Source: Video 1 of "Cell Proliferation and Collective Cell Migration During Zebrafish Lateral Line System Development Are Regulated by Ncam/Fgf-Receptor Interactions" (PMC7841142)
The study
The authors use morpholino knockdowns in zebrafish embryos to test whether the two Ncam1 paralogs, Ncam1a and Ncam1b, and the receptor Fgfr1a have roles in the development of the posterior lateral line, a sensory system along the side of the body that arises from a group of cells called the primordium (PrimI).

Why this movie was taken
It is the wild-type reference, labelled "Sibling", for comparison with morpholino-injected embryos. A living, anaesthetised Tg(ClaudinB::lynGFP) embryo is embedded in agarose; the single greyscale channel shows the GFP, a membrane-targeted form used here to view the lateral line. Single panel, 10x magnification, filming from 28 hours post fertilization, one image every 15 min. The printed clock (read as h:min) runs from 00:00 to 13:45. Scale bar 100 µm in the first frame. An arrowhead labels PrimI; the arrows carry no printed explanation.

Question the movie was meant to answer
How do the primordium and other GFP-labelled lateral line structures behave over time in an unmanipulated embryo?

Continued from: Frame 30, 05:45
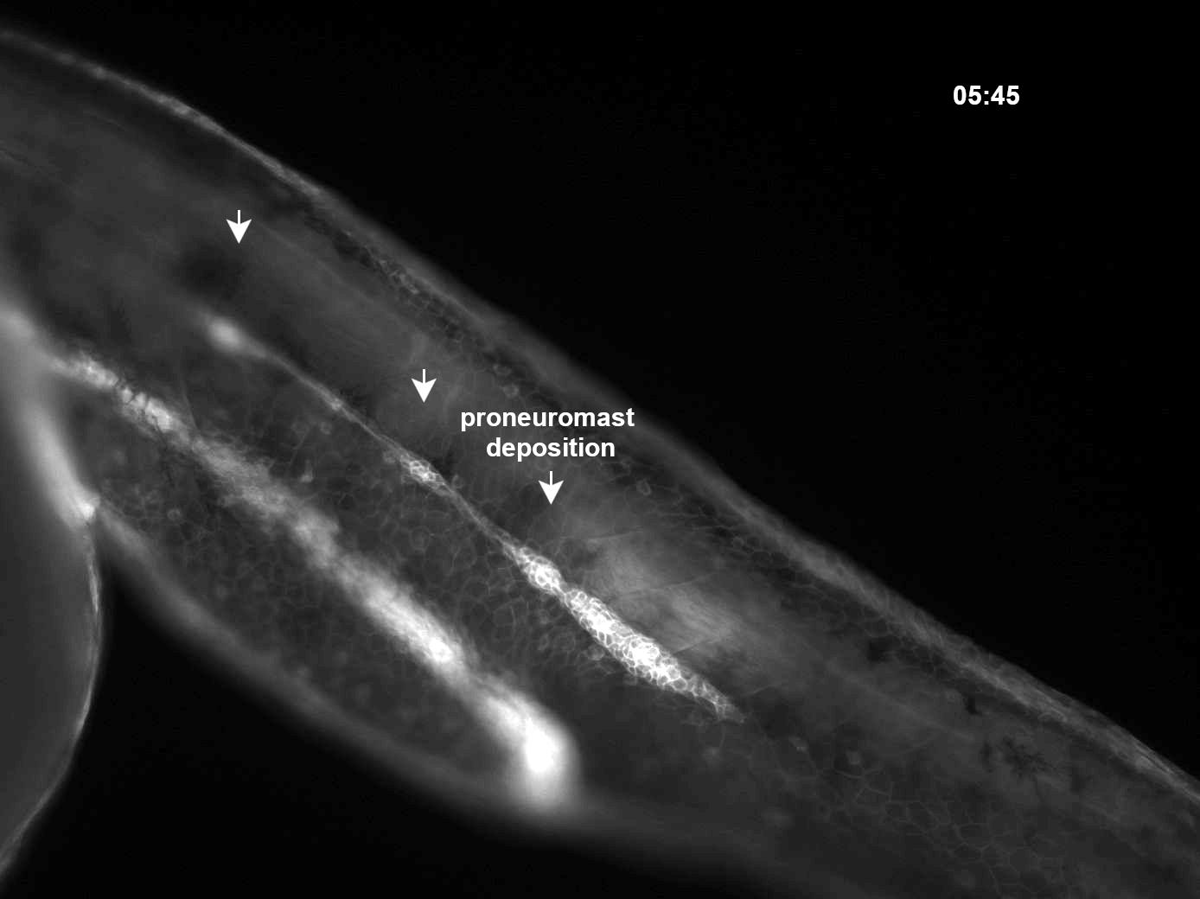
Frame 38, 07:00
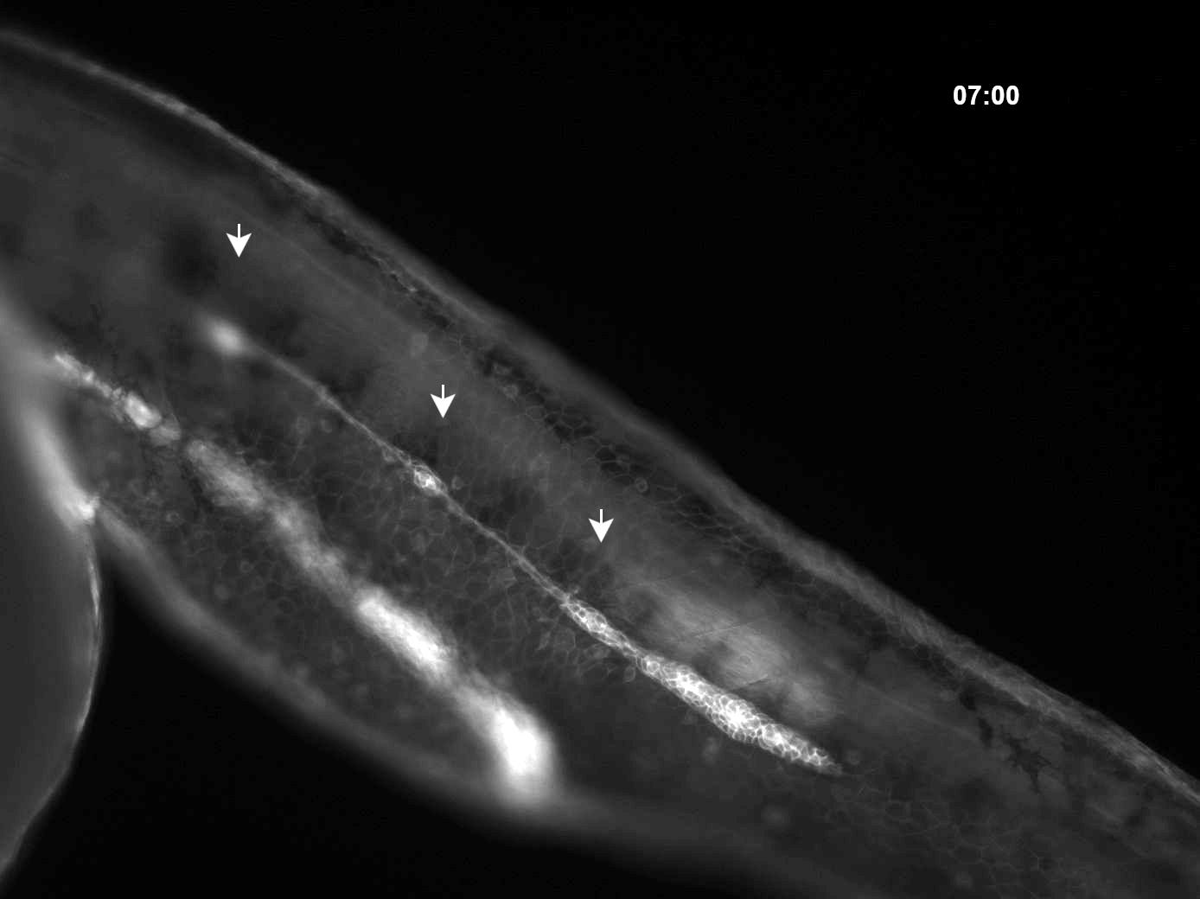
PrimI is drawing away from its newest proneuromast, but the two have not fully separated. Its front advances at a roughly steady pace, by about half the length of the body ahead of the waist, while the rear cluster covers only about 60% of that distance. The cluster lengthens and the waist draws into a bridge a few cells wide, so adhesions probably still tow the cluster, as in the previous cycle. Loss of chemokine-driven motility would explain the lag but is not visible here.

The preceding proneuromast barely moves once slight embryo drift is considered, and by 06:45 it is shorter and rounder, with its membranes gathered into a compact mesh. This fits rosette compaction after deposition, although focus may contribute. The strand ahead of it nearly doubles in length and thins without breaking, consistent with future interneuromast cells stretching and rearranging.

PrimI's body is slightly longer but also slimmer, so stretching may explain the change as well as cell division; no divisions are resolved.

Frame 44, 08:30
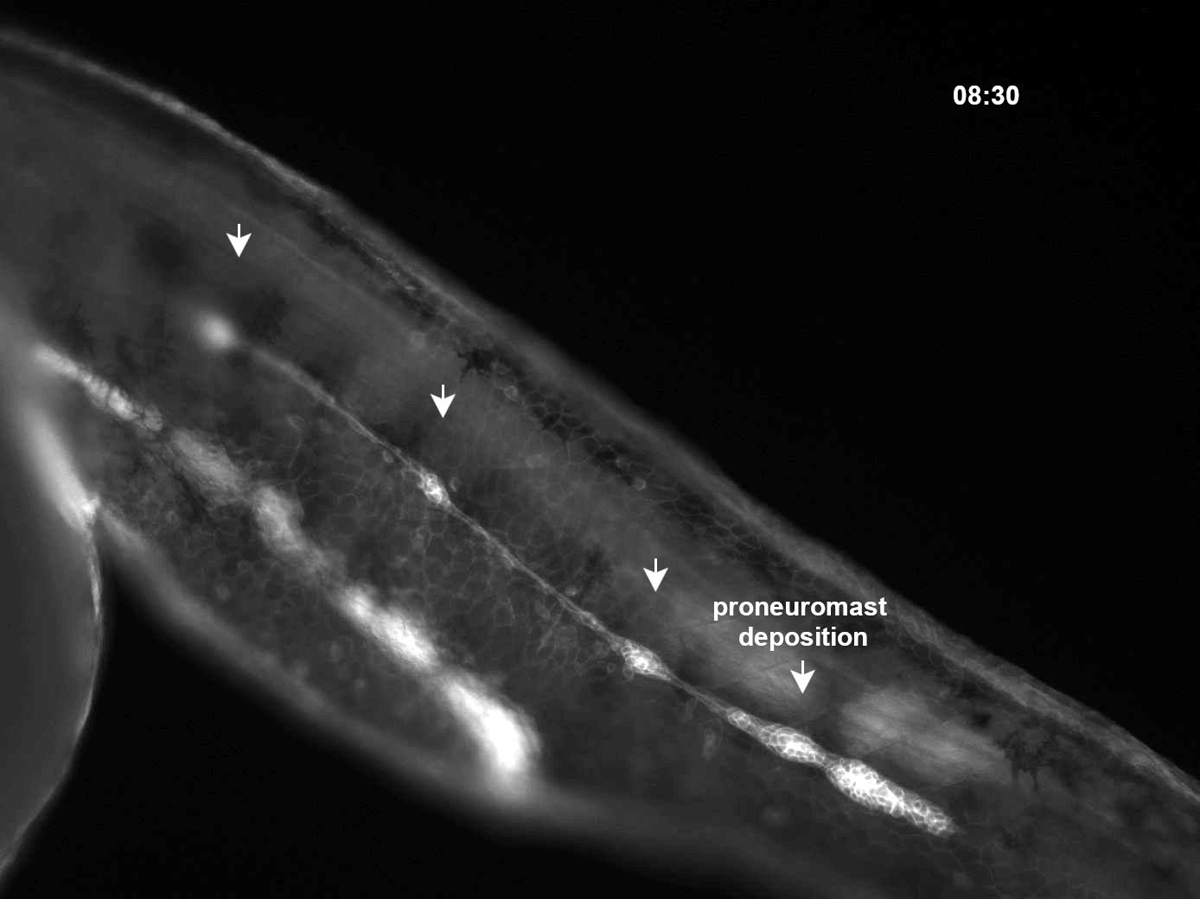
PrimI completes one deposition and starts the next while still migrating. The rear cluster follows it until about 08:00, shortening into a compact mesh, then stops. PrimI's front advances at a steady pace throughout, so the thin bridge lengthens fastest after the cluster halts, without breaking. Flank attachment now probably outweighs the pull through this bridge, whose cells are probably becoming interneuromast cells.

By 08:15 a waist is distinct in PrimI, and the authors mark the rounded group behind it as proneuromast deposition. This rear tissue is not one unit: a second, shallower waist sets off a much smaller group of cells at its headward end. Waists ahead of the main rear groups became clear near 03:15, 05:45 and 08:15, so the cycle repeats about every two and a half hours, probably paced by rosettes maturing as Wnt activity recedes toward the front. The body ahead of the new waist is only about 60-65% of its 07:00 length, so proliferation has not offset this shedding.

The blurred glow dorsal to PrimI shifts tailward with it and is probably the opposite flank's primordium seen through the trunk.

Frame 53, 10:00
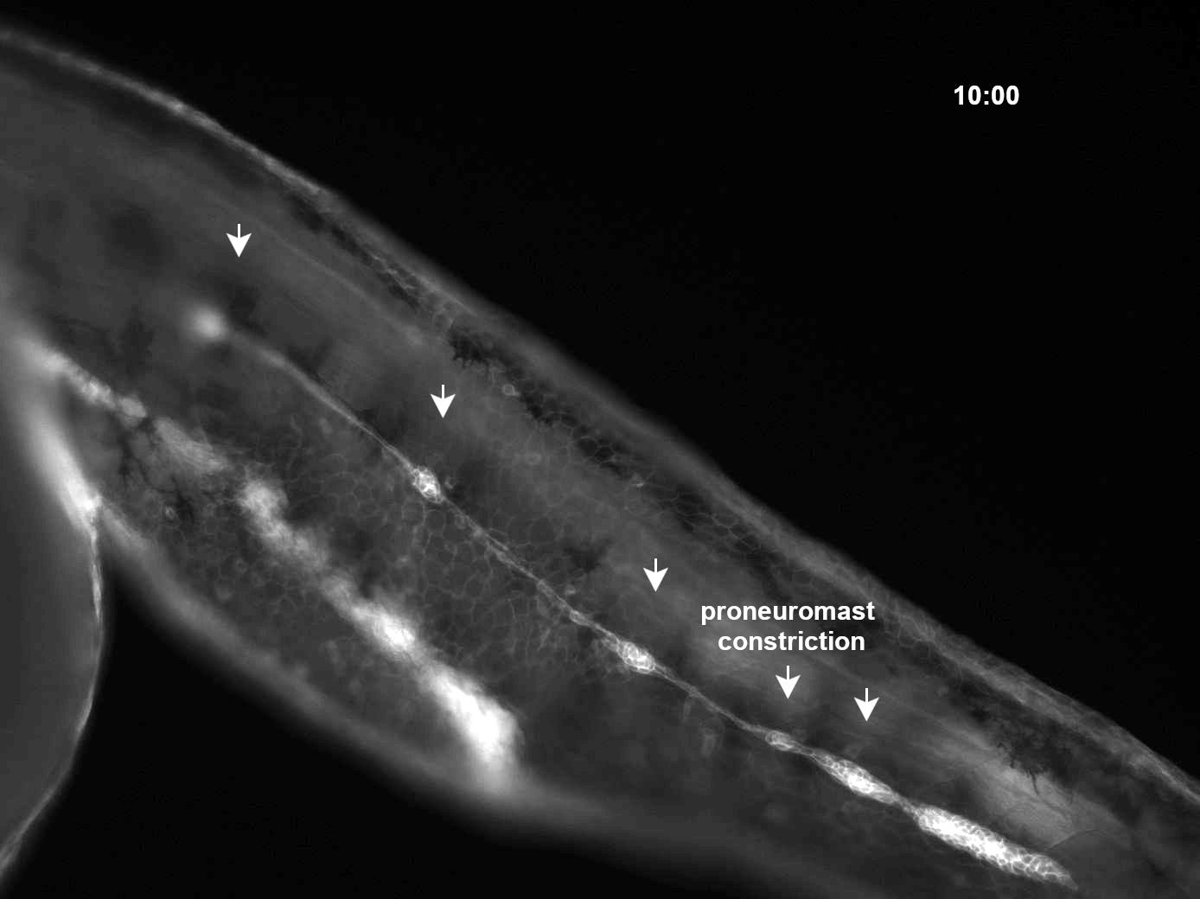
The lagging rear tissue divides into two unequal groups while PrimI migrates on at a roughly steady pace, about 65 µm/h. By 09:15 the handful of cells at its headward end is pinching off from the larger cluster. This small group then almost stops, moving only 10-15 µm in the next 45 minutes, while the cluster keeps creeping, so the link between them thins without breaking, and the authors mark this as proneuromast constriction. The stragglers are probably cells outside the main rosette that anchored to the flank first. They could become a small proneuromast or disperse into the interneuromast chain.

The larger cluster, with its dense membrane mesh, covers a little over half PrimI's distance and stays joined by a short neck, so adhesion probably still tows it. PrimI's body is about a fifth longer but slimmer, so stretching as well as proliferation could explain the gain. The blurred glow again keeps pace with PrimI, supporting an opposite-flank primordium.

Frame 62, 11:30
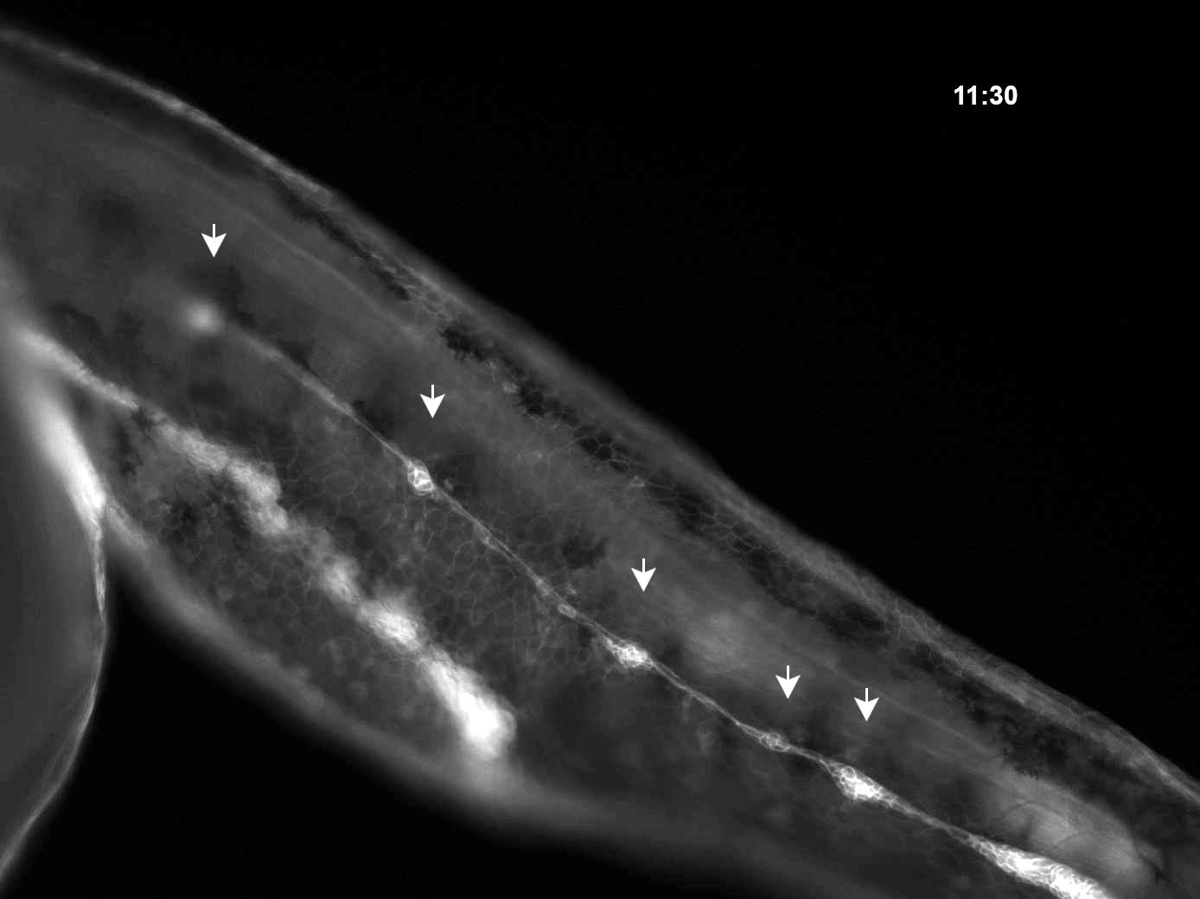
The larger proneuromast settles while PrimI keeps migrating and starts another deposition. The cluster creeps slightly tailward until about 10:45, then nearly stops once small embryo drift is considered. PrimI's rear draws away, so the neck becomes a slender bridge several times longer, still unbroken. As before, flank attachment now probably outweighs the pull through these future interneuromast cells. The cluster also shortens into a denser membrane mesh, consistent with rosette compaction.

By 10:45 a new waist divides PrimI itself. The group behind it has membranes radiating from a bright centre, as in a rosette, and its rear edge slows to less than half its earlier pace. This comes about two and a half hours after the 08:15 waist, so the deposition rhythm holds. By 11:30 the waist is shallower but still present, and the two groups remain broadly joined. PrimI's front is cut off by the edge of the view, so its length and speed can no longer be measured.

The handful of cells left behind the settled cluster stays in place as a discrete knot. This favours a small proneuromast over dispersal into the chain, but does not settle its fate. A blurred round patch on the trunk stays still while the more tailward glow advances, probably an opposite-flank proneuromast behind its primordium.

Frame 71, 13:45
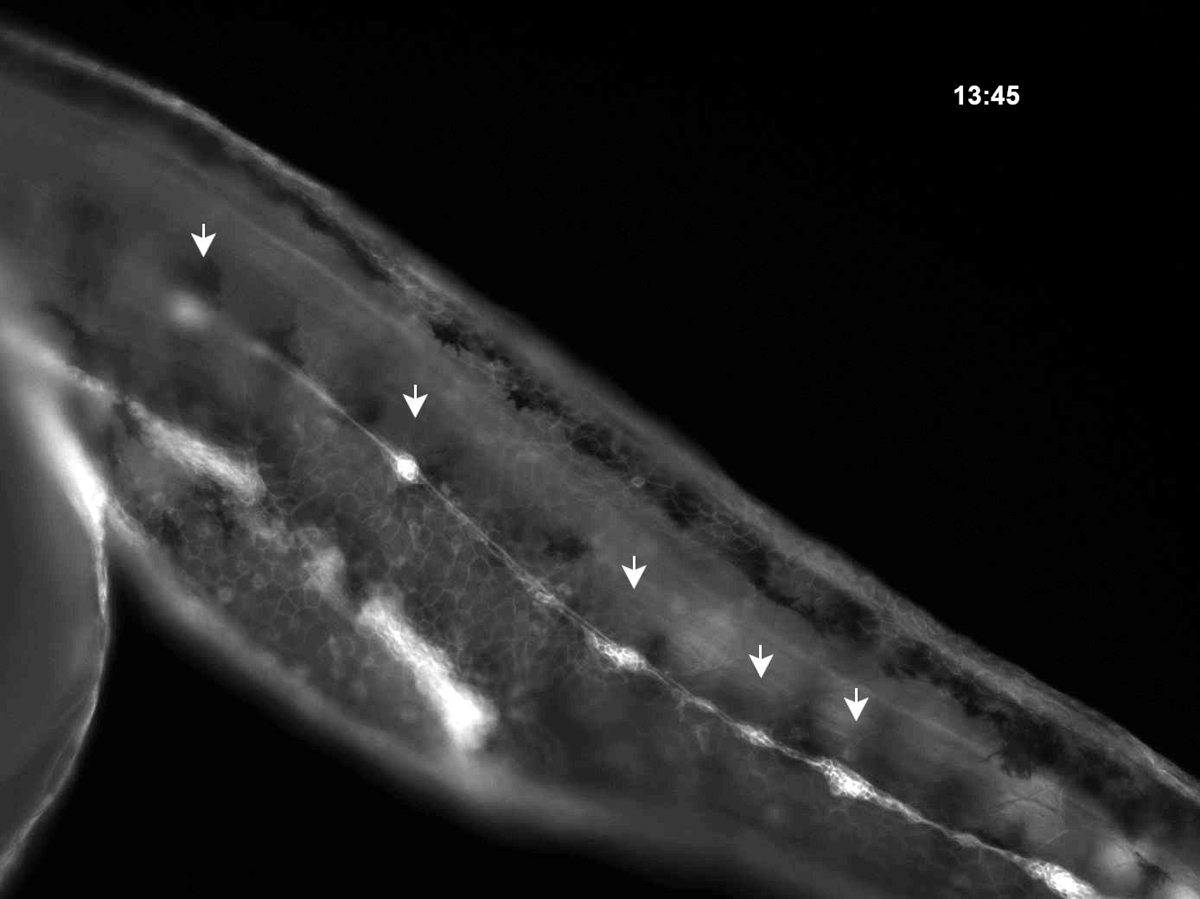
The migrating tissue is probably leaving another proneuromast near the tailward edge of the view. The rear group set off by the 10:45 waist creeps until about 12:15, then nearly stops as a dense membrane mesh, while its link to the settled cluster behind lengthens and thins without breaking. This suggests that flank attachment now outweighs towing, as in earlier cycles. PrimI's front has probably moved on out of view, so the separation itself cannot be confirmed.

The older proneuromasts hold position apart from slight embryo drift. One changes from a loose ring of cell outlines into a small, solid mesh by 12:45, consistent with cells drawing tighter around a rosette centre, though focus may contribute. The small knot slightly lengthens along the strand, weakening the small-proneuromast reading; it may join the interneuromast chain.

The presumed pronephric duct looks increasingly interrupted. Shifting melanophores or bending of the tubule could produce these gaps, so they do not show that it has broken.

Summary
PrimI is a cohesive migrating tissue that builds the lateral line by shedding its rear cells. In earlier work, a self-made Cxcl12a gradient guides it, while Wnt and Fgf signalling balance growth at the front against rosette formation behind; lynGFP shows only membranes and tissue shape. At 00:00 PrimI is on the trunk, with a probable first proneuromast behind it. The view jumps tailward between 01:15 and 01:30, probably hiding two to two and a half hours, and a second cluster then trails it. New waists appear in PrimI near 03:15, 05:45, 08:15 and 10:45. Measured against the flank, its front advances at about 85-90 µm/h early and 65-70 µm/h by 10:00, around the 80 µm/h reported elsewhere (PMC11459259). Each rear group first creeps along at roughly half PrimI's speed, then settles and usually compacts, while its bridge stretches without breaking, probably as interneuromast cells. From about 09:15 the third of these groups splits unequally. PrimI's front leaves the view by 11:30, and by 13:45 a continuous strand links the clusters, including a probable further proneuromast formed behind the 10:45 waist.

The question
The movie answers this clearly for visible tissue behaviour, but only partly for the whole course. In an unmanipulated embryo PrimI migrates steadily as one group and repeatedly sheds proneuromasts without halting. The 04:45 and 08:30 frames show successive stages of deposition, and 13:45 shows settled proneuromasts joined by a continuous strand. The authors' printed labels support reading the 03:45, 05:45 and 08:30 waists as deposition and the 10:00 narrowing as constriction. The view jump, the lost front and the unseen arrival at the tail tip limit timing and completeness. One sibling cannot show normal variation: in the study's control-morpholino movie, deposition labels fall at 00:45, 07:30 and 12:30, so the rhythm is not fixed. This movie alone cannot test Ncam1a, Ncam1b or Fgfr1a.

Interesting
The rear group shed from 08:15 leaves a small knot and a larger proneuromast. The split is clear; the knot's fate is uncertain. It may be a minor rosette or interneuromast cells that anchored early. In other work, slowing the trailing cells stretches the primordium and can split one rosette into two (PMC12190344), so uneven towing might explain it. Photoconverting the knot and following its cells, with later neuromast markers, would decide its fate.

Shed clusters creep before stopping, suggesting that adhesion to PrimI tows them until flank attachment wins. I am moderately confident, since residual motility could also explain it. Cutting the bridge with a laser during the creep should stop a towed cluster at once, but not a self-propelled one.

After the view jump, the main settled proneuromasts lie roughly 200-220 µm apart, although PrimI's body ahead of the waist shrinks from about 190 to 115 µm between 04:45 and 08:30. Spacing may therefore follow a deposition rhythm multiplied by speed rather than PrimI's size. This is tentative: it rests on few intervals, and the control-morpholino embryo spaces its clusters unevenly, at roughly 320, 175 and 130 µm. Tracking nuclei and divisions in many embryos, then slowing migration or proliferation separately, would test it.

